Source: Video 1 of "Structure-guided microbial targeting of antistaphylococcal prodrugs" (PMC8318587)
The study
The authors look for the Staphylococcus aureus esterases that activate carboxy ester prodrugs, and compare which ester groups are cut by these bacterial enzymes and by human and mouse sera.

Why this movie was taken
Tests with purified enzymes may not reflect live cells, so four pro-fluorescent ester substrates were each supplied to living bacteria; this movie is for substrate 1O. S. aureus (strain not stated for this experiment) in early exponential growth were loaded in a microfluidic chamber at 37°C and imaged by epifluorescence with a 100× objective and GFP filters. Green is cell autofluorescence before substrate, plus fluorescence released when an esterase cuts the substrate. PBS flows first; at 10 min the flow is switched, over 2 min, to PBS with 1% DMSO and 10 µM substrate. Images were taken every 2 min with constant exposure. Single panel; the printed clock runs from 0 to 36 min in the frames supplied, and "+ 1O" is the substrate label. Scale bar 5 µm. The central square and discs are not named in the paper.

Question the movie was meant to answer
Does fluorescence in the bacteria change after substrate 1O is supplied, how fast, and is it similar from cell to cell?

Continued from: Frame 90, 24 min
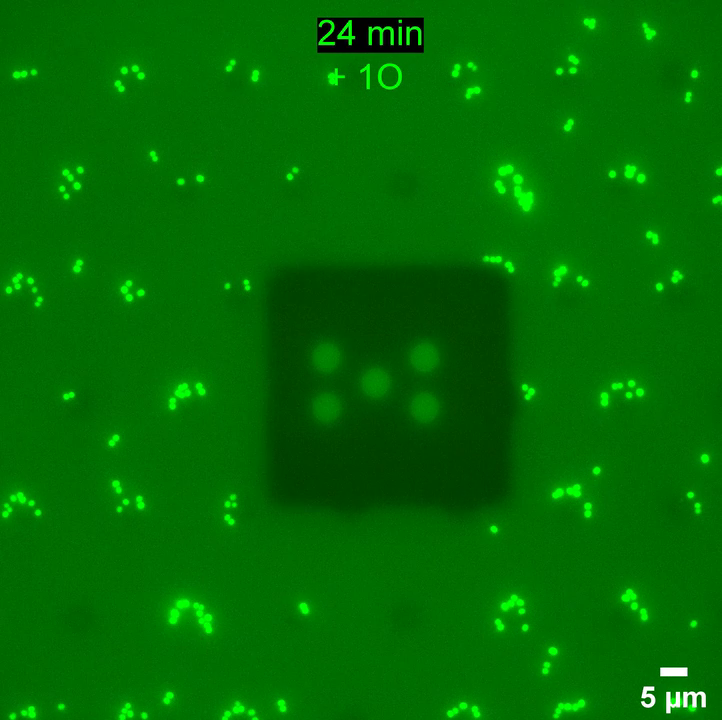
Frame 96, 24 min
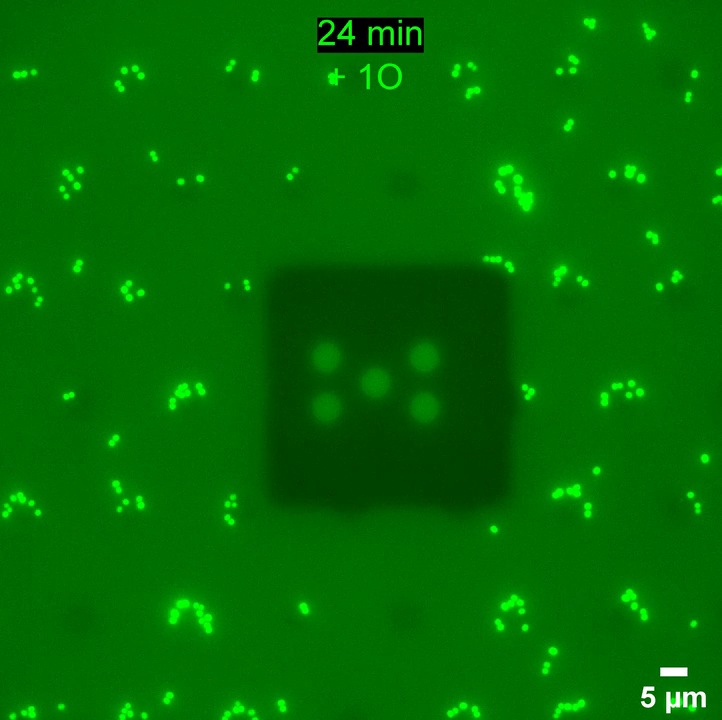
The cocci show no biological change here: the clock still reads 24 min and images were taken only every two minutes, so this is almost certainly the same exposure shown again. Every cell keeps its place and brightness and the medium stays level, but that adds no evidence that product formation and loss are balanced, or that product has equilibrated with the medium.

The two local changes noted at 24 min also remain untested. The outward shift at the right-hand end of the arched group, below and left of the square, still rests on one image, as does the renewed dimness of the pair outside the square's upper left edge. At 26 min, end cells that have lodged or separated should keep their new position, whereas loosely held cells swinging in the flow could move back.

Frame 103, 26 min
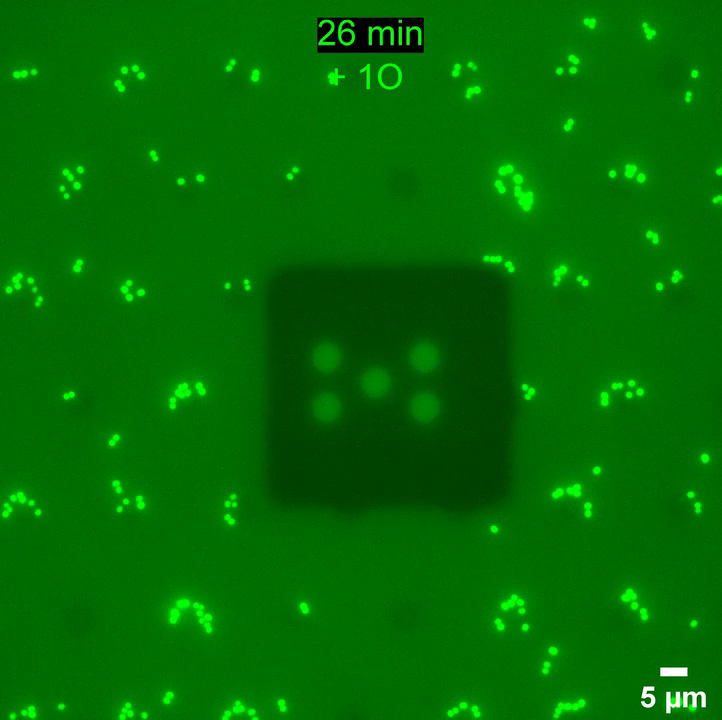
The cocci remain at their plateau from 24 to 26 min, fourteen minutes after the exchange should have ended, with the medium level and dimmer cells still not catching up. Such lasting differences rule out a simple delay in entry as the reason for the dim cells; size, focus, esterase content, retention or a steadily lower rate of entry balanced by loss fit better. Because the cocci stay well above the medium, equilibration to equal product concentrations inside and out cannot explain the plateau. Product must be bound or trapped in the cells, or continually made there as fast as it is lost.

The end cocci of the arched group below and left of the square keep their outward position. That favours lodging or a completed separation over swinging in the flow, though it does not distinguish the two. The pair outside the square's upper left edge also stays dim, so its brightening at 22 min was transient. No coccus visibly divides, lyses or detaches.

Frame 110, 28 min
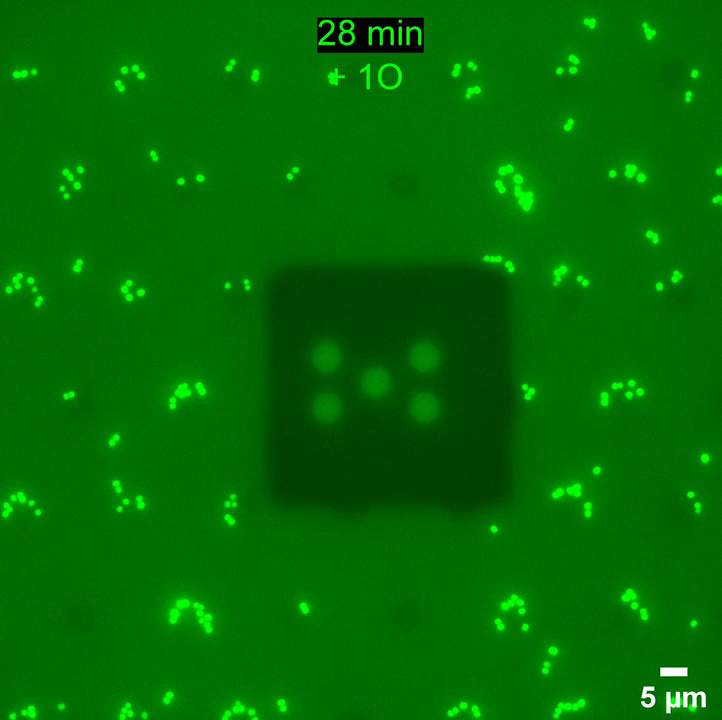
The cocci stay at their plateau from 26 to 28 min: bright and dim cells largely keep their ranking, and the medium stays level. Sixteen minutes after the exchange should have ended, either supply and loss of fluorescent product are balanced, or the places in the cell that hold product are filled. The unclipped edges of isolated cells show no change beyond a few per cent, but a slow rise could still be hidden in the brightest, most crowded ones. If product is continually made and lost, slower substrate entry would hold a cell at a lower steady level, just as less esterase or faster leakage would, so a dim cell's level does not reveal which step limits it.

The end cocci of the arched group below and left of the square keep their outward position for a second interval, further supporting lodging or completed separation. The pair outside the square's upper left edge stays dim. No coccus visibly divides, lyses or detaches, so there is no sign that substrate or product is acutely destroying the cells.

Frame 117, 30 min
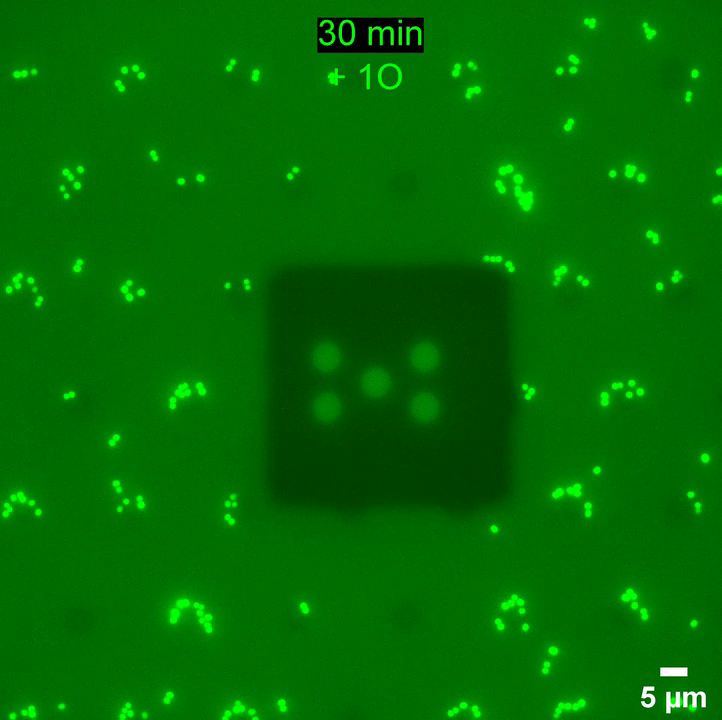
The cocci show no clear change from 28 to 30 min, so they remain at a plateau eighteen minutes after the exchange should have ended. Dim and bright cells largely keep their ranking and the medium stays level. Esterase cutting probably continues, with product lost as fast as it forms. Alternatively, product held by a limited number of binding sites inside the cell, once filled, could give the same plateau without much ongoing turnover. Only withdrawing substrate and watching whether the cells fade would separate these.

The tight cluster above the square's upper right corner and the end cocci of the arched group below and left of the square keep their arrangement, so no further rearrangement is visible. None of the cocci visibly divides, lyses or detaches, consistent with intact cells in a medium without a carbon source, though fluorescence alone does not show that they are viable.

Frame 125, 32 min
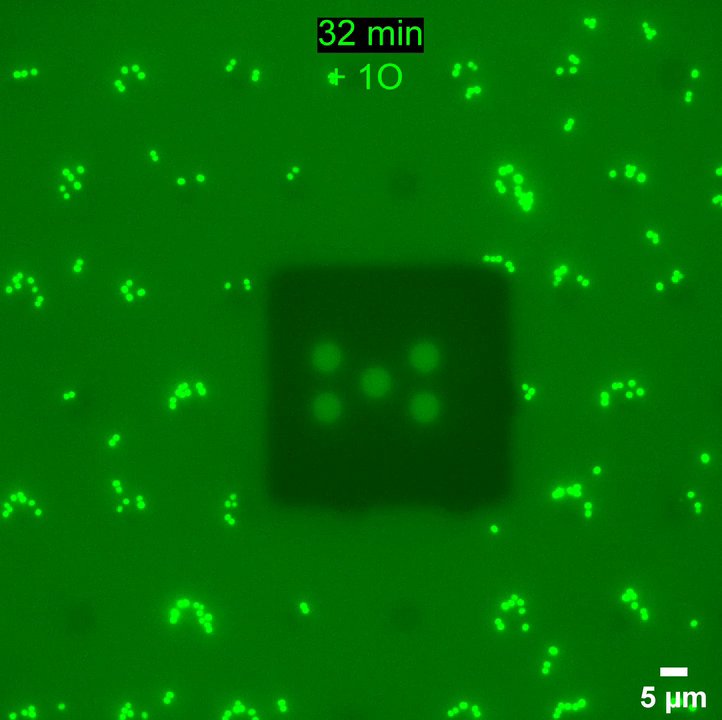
The cocci show no clear change from 30 to 32 min, so the fluorescence plateau now extends to twenty minutes after the exchange should have ended. Dimmer cells still trail their brighter neighbours, and the medium stays level.

This persistence adds one constraint. The cells have spent over half an hour in PBS without a carbon source, so their energy reserves may be falling. If energy-driven efflux were the main route of product loss, failing pumps should let the cocci brighten, yet the unclipped edges of isolated cells stay level. Either the cells still have enough energy, or loss is mostly passive, or the signal is set by filled binding sites; the movie cannot separate these. A slow drift in the clipped cells also remains possible.

The groups keep their arrangement, including the outward end cells of the arched group below and left of the square, and no coccus visibly divides, lyses or detaches.

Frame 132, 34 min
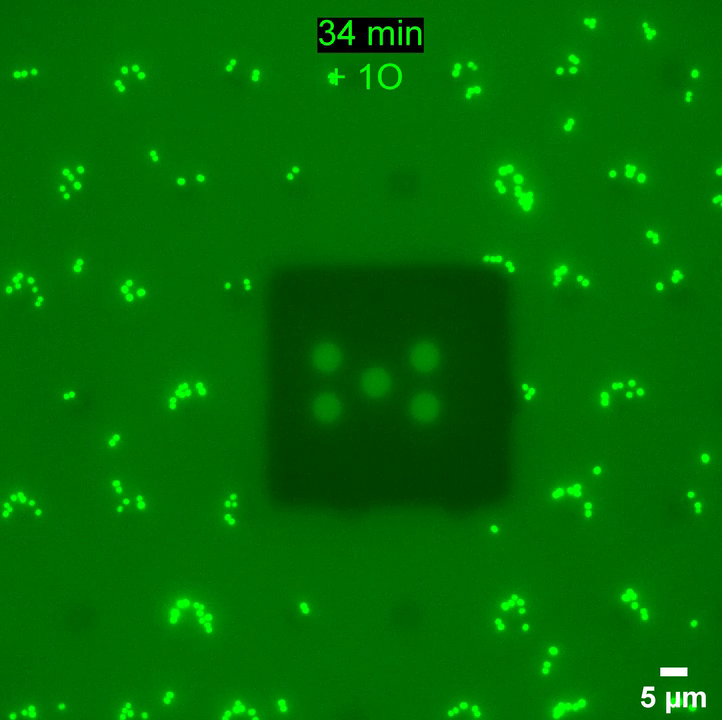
The cocci stay at their fluorescence plateau from 32 to 34 min, now twenty-two minutes after the exchange should have ended. Dimmer singles and pairs still trail their neighbours and the medium is level, so product supply and loss still appear balanced, or its binding sites filled. The lasting signal also argues against widespread loss of membrane integrity, because freely diffusing product should then escape into the flow, though bound product could remain.

One local exception is the group at the lower edge of the field, beside the scale bar: its left end gains a bright mass beside the existing cocci, and the unclipped glow around it nearly doubles above the medium. As the rest of the population is unchanged and the mass extends to one side of the chain, a newly lodged coccus or two is likelier than a small tilt or faster ester cutting, though a local gain in retained product is possible. Elsewhere, no coccus visibly divides, lyses or detaches.

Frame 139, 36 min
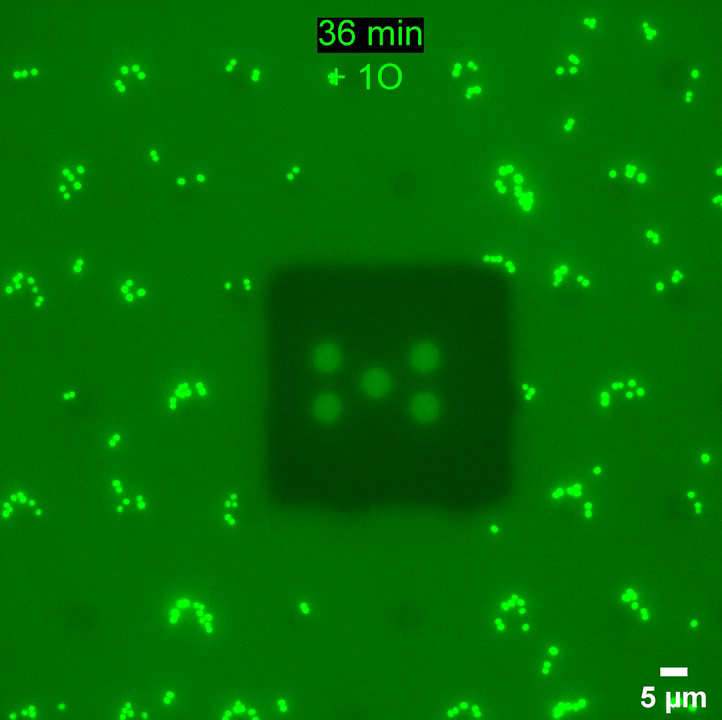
The cocci end the movie at the same plateau, with no clear change from 34 to 36 min, twenty-four minutes after the exchange should have ended. Dimmer singles and pairs still trail their neighbours and the medium is level, so net product accumulation remains undetectable in the unclipped edges of isolated cells.

The left-end cocci of the group beside the scale bar keep their fuller, merged look. A momentary tilt or focus shift is therefore less likely than at 34 min, leaving a newly lodged cell, a lasting shift or locally retained product.

For the movie's question, all but one of roughly 160 followed spots respond to 1O within one two-minute interval, as fast as delivery allows this to be measured. The exception, a faint spot near the field's right edge, never brightens and may be debris or a dead or leaky cell. The responders' timing looks alike, but clipping hides how similar their final levels are. Rapid entry and cleavage by esterases already present fits best. The movie cannot identify the enzymes, nor exclude some uptake of product formed outside. No coccus visibly divides, lyses or detaches.

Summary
*S. aureus* cocci probably activate 1O in the cytoplasm: substrate crosses wall and membrane, resident esterases cut its ester, and fluorescent product accumulates if made faster than it is lost. From 0 to 10 min in PBS, cells showed only autofluorescence. It dropped early together with the medium, probably through rinsing or bleaching, then fell only about 8% from 4 to 10 min. By 12 min, within the two-minute exchange, all but one faint spot of roughly 160 were strongly fluorescent, probably about fivefold above their baseline. The medium brightened too, so some product probably formed outside cells. From 14 to 36 min the population stayed at a visible plateau, consistent with production balancing loss or with filled binding sites, although about nine in ten cells reached the display limit. A few groups changed locally: the tight cluster above the square's upper right corner swelled at 18 min then shrank, the arched group below and left of the square extended outward from 24 min, and the group beside the scale bar gained a bright mass from 34 min, probably a newly lodged cell. No coccus visibly divided or lysed.

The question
Partly answered. Fluorescence clearly rises after 1O is supplied: cells are at baseline at 10 min and bright at 12 min, standing further above a medium that also brightens. The response takes two minutes or less, but substrate delivery and the imaging interval set that limit, so the true cleavage rate is unknown. The companion movies help: with 9C the cells stay at autofluorescence, so DMSO and the flow switch alone do not cause the rise, and with 3C the cells brighten over more than twenty minutes while the medium stays dark. So 1O responds far faster, but with a cell-free background that 3C lacks. Nearly all followed cells respond to 1O in the same interval, so timing is similar at this resolution. Final levels are less certain: dim cells persist beside bright ones from 14 to 36 min, while clipping hides differences among the brightest. Without an esterase-deficient strain or free-product control, the movie cannot name the enzymes or exclude uptake of external product.

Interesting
1. Cells stop visibly brightening by about 14 min despite renewed substrate. Product loss may match production, or binding sites may be full. The plateau is fairly certain for the population, from the unclipped edges of isolated cells; its cause is unknown. Withdraw 1O and follow fading, with and without efflux inhibitors, at lower exposure.

2. Cells that were dim in PBS tend to stay comparatively dim with 1O, such as the small pair well to the left of the square (10, 18 and 36 min); estimates from cell edges in 54 isolated cocci keep a moderate rank correlation. Cell volume or focus may scale both signals, or uptake, esterase content or retention may differ. My confidence is moderate for the trend and low for the cause. Measure unclipped signal per volume in z-stacks, with a constitutive reporter.

3. One faint spot near the field's right edge, level with the square's lower edge, glows weakly in PBS but never brightens with 1O, beside cocci that do. It may be debris, or a dead or leaky cell that cannot make or keep product. That it fails to respond is fairly certain, its identity unknown. Add a membrane-integrity dye and phase contrast, and ask whether non-responders are the damaged cells.

